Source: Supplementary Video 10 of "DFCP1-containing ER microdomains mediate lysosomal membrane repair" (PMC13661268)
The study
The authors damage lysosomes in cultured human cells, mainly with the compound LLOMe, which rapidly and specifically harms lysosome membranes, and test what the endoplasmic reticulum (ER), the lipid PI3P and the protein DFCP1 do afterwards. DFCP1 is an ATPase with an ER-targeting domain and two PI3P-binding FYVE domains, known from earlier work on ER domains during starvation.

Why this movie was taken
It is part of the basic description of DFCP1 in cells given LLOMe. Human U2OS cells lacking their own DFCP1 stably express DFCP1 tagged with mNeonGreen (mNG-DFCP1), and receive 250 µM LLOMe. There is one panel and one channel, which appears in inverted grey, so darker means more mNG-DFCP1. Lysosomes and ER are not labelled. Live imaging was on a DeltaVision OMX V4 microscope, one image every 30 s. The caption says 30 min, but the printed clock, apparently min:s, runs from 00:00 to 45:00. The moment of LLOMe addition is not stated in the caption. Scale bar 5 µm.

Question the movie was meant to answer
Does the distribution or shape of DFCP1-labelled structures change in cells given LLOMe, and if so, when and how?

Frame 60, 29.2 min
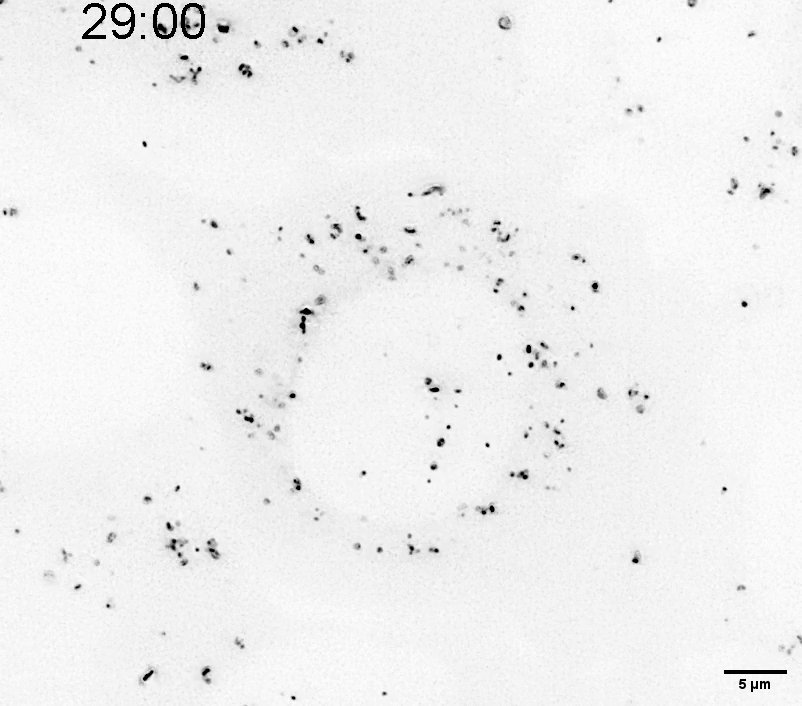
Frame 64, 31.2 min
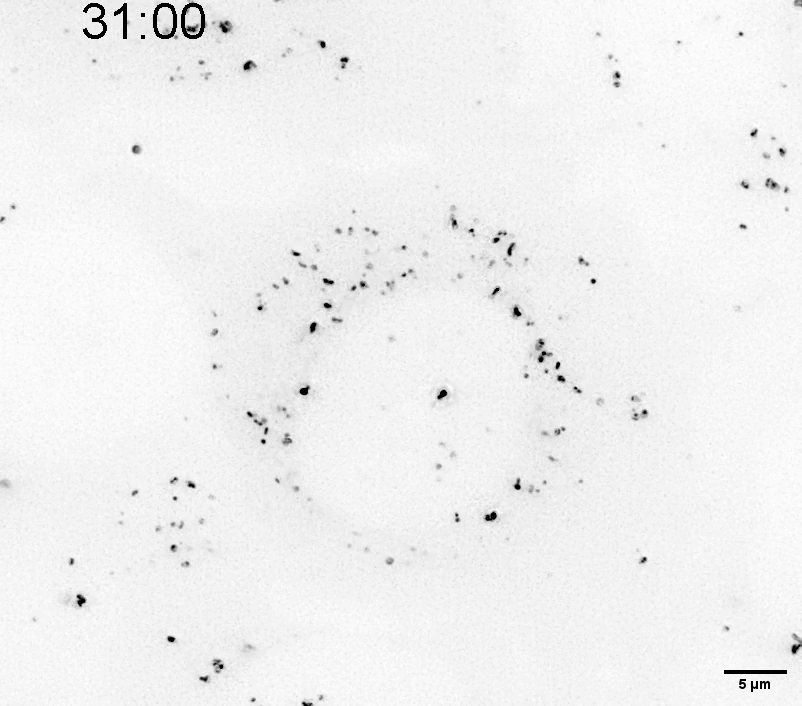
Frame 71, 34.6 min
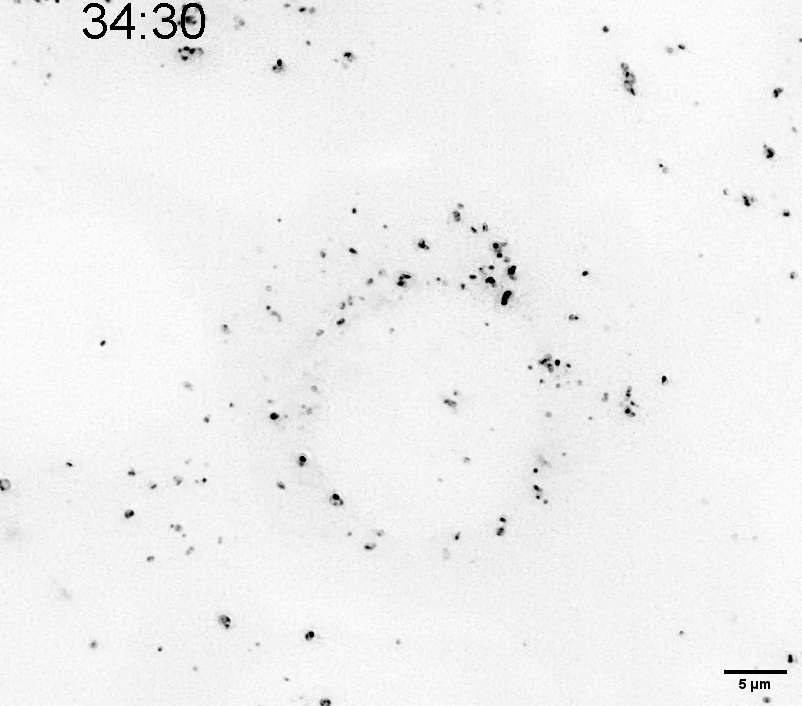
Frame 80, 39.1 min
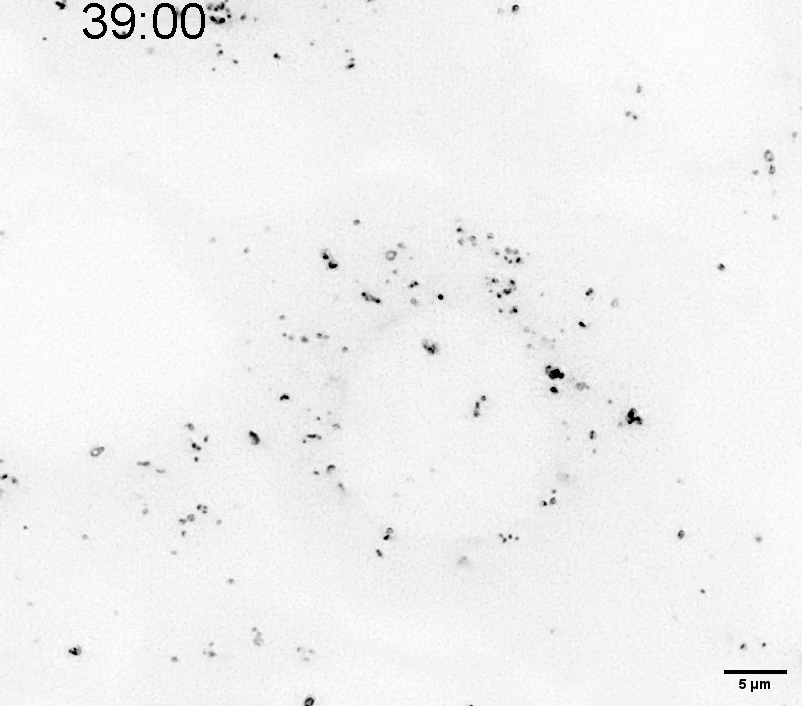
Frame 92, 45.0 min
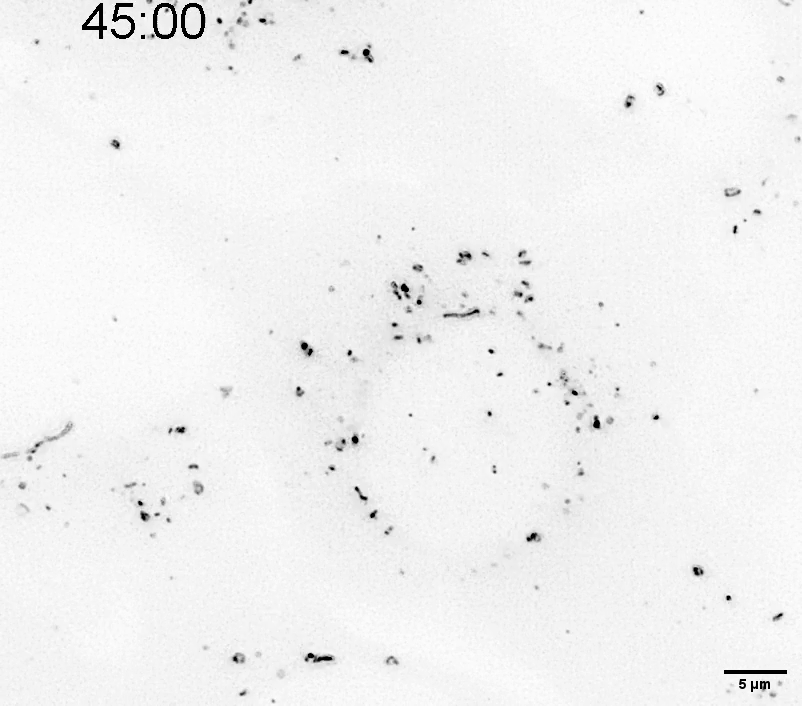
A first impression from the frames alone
A long, apparently hollow DFCP1-coated tubule grows late, after the DFCP1 signal has fallen. Seen: a stub at 42:00 becomes a continuous strand over 8 µm long by 44:00, then turns wavy and unevenly labelled by 45:00. Its tip advances about 4 µm in 30 s, and part of its course shows two labelled edges with a paler interior. It appears more than 20 min after membrane DFCP1 peaks, when most sites are small dots, so tubulation is not simply a by-product of maximal recruitment. Inference: DFCP1 may coat or flank a lysosomal tubule during a later reformation phase, or line a sliding ER tubule. Established: lysosome tubulation after LLOMe is known from other work, but DFCP1 along such a tubule is not explained by the background.

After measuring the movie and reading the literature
A long DFCP1-marked tubule extends after lysosome damage
In one cell, more than half an hour after lysosomes were damaged, a thin tubule patchily marked by the ER protein DFCP1 reached at least 8 µm within about two minutes and then shortened; one similar tubule in the same movie had appeared at the peak of the response, and what lies inside either is unknown.

Identity first: nothing in this movie, or in the five others opened, shows which membrane the tubule is. There is no lysosome, ER or microtubule marker on it, and the decisive co-imaging could not be run.

What is seen is real. A stub at 42:00 becomes a continuous DFCP1-labelled strand of at least 7.2 µm at 43:00 and 8.0 µm at 44:00, with one tip step of 4.4 µm in 30 s; it then shortens to 6.3 µm and buckles. Drift is at most about 2 px per frame and labelling never falls to background. A chance row of vesicles or motion smear does not fit.

Two parts of the first account fail or weaken. 'Hollow': width mostly equals that of small puncta, and two edges are resolved over 10-15% of the length in 2 of 6 frames; the tip loop is clear only at frame 92. Robust is the patchiness, which resembles DFCP1 arcs on single lysosomes. 'Late': of the two long tubules in this movie, one occurs at 18:00-19:00, at maximal DFCP1 signal, joined to a bright cluster before it separates and shortens. Whole-field signal was at 45% of peak during the late event, but the corner concerned had not clearly fallen. So independence from maximal recruitment, or a later reformation phase, is not shown.

Long tubules: 2 events in the main movie, 0 in five others. Short convincing ones appear in LLOMe panels of two. None was detected with ML-SI3, ML-SI3 + LLOMe or DFCP1-DeltaER, though these panels have little signal, are single fields and stop at 30 min. The filter recovers the main tubules at those pixel sizes, but also gives a few false short hits before LLOMe. Against a coated lysosomal tubule, the one VPS13C-positive elongated body seen lacked DFCP1.

I favour, narrowly, a tubule from a damaged endolysosome carrying DFCP1-positive ER patches (about 45%) over a DFCP1-rich ER tubule alone (about 40%). The source text mentions tubular domains with a PI3P probe and dynamic DFCP1 structures, but no long DFCP1 tubule was found in it; its figures could not be viewed. The nearest opened paper, PMC12459091, describes JIP4/RILPL1-positive tubules from LLOMe-damaged lysosomes that elongate, retract and divide. What is left as new is DFCP1 along such a long tubule, in two events of one movie.

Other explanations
1. A DFCP1/PI3P-rich ER tubule by itself, or pulled by an organelle at its tip (sliding ER): about 40%. For: DFCP1 stays associated with ER, the ER-targeted PI3P probe marks 'tubular' domains, width near the resolution limit. Against: patchiness, doubled edges in places and the pale tip loop, all weak. The data do not separate this well from the best explanation.
2. Chance row of vesicles: under 3%. Against: one continuous strand over 6 frames without a gap to background.
3. Motion smear through a z-stack or projection: about 2%. For: one object at frame 38 shows equally spaced stripes. Against: the tubule lasts 2.5 min.
4. Two edges created by deconvolution or motion: about 40% for that feature alone; spacing 0.24 µm, small dips except at frame 92.
5. Other PI3P-positive carrier (endosome or macropinosome recycling tubule): about 8%; untested.
6. Effect of stable mNG-DFCP1 expression: not excluded; no endogenous tag or vehicle movie. ML-SI3 alone gave 0 (1 field).

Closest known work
Nearest opened: PMC12459091 (passages): LLOMe-damaged lysosomes, in U2OS among others, emit JIP4/RILPL1-positive tubules that elongate on tyrosinated microtubules, retract and divide. Same: form and behaviour. Different: marker, added LRRK2, mostly 2 h; search for DFCP1 gave no passage. PMC11188082 is its preprint (abstract only).
PMC13661268 (source, opened): tubular PI3P-probe domains, DFCP1 partly encircling damaged lysosomes; no long DFCP1 tubule found in text.
PMC9634967 'The endoplasmic reticulum contributes to lysosomal tubulation/sorting driven by LRRK2': title only, from a reference list, not opened; it may weaken the novelty.
PMC12081312 (opened): VPS13C tethers damaged lysosomes to ER; no membrane-tubule or DFCP1 passage found. PMC13328759 (opened): same result. PMC10329651 (opened): DFCP1 ATPase in autophagy; no DFCP1-coated tubule found with the words searched. PMC4585463 and PMC5412567: abstracts only; PI3P and ER contacts in tubule regulation.
LEFT AS NEW: DFCP1 along a tubule over 5 µm after LLOMe, 2 events in 1 movie.

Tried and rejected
Drift: at most about 2 px per frame. Row of vesicles: no gap to background. Hollow along the course: rejected as a general feature; doubled in 10-15% of length in 2 of 6 frames. Strictly late, after decline: rejected by the frame 38-43 tubule and by signal not clearly fallen in the same corner. Coarser pixels as the reason for none elsewhere: rejected by resampling. Short filter hits as a count: not trusted, because of pre-LLOMe and perinuclear false hits. Identity from two-colour movies: not obtained.

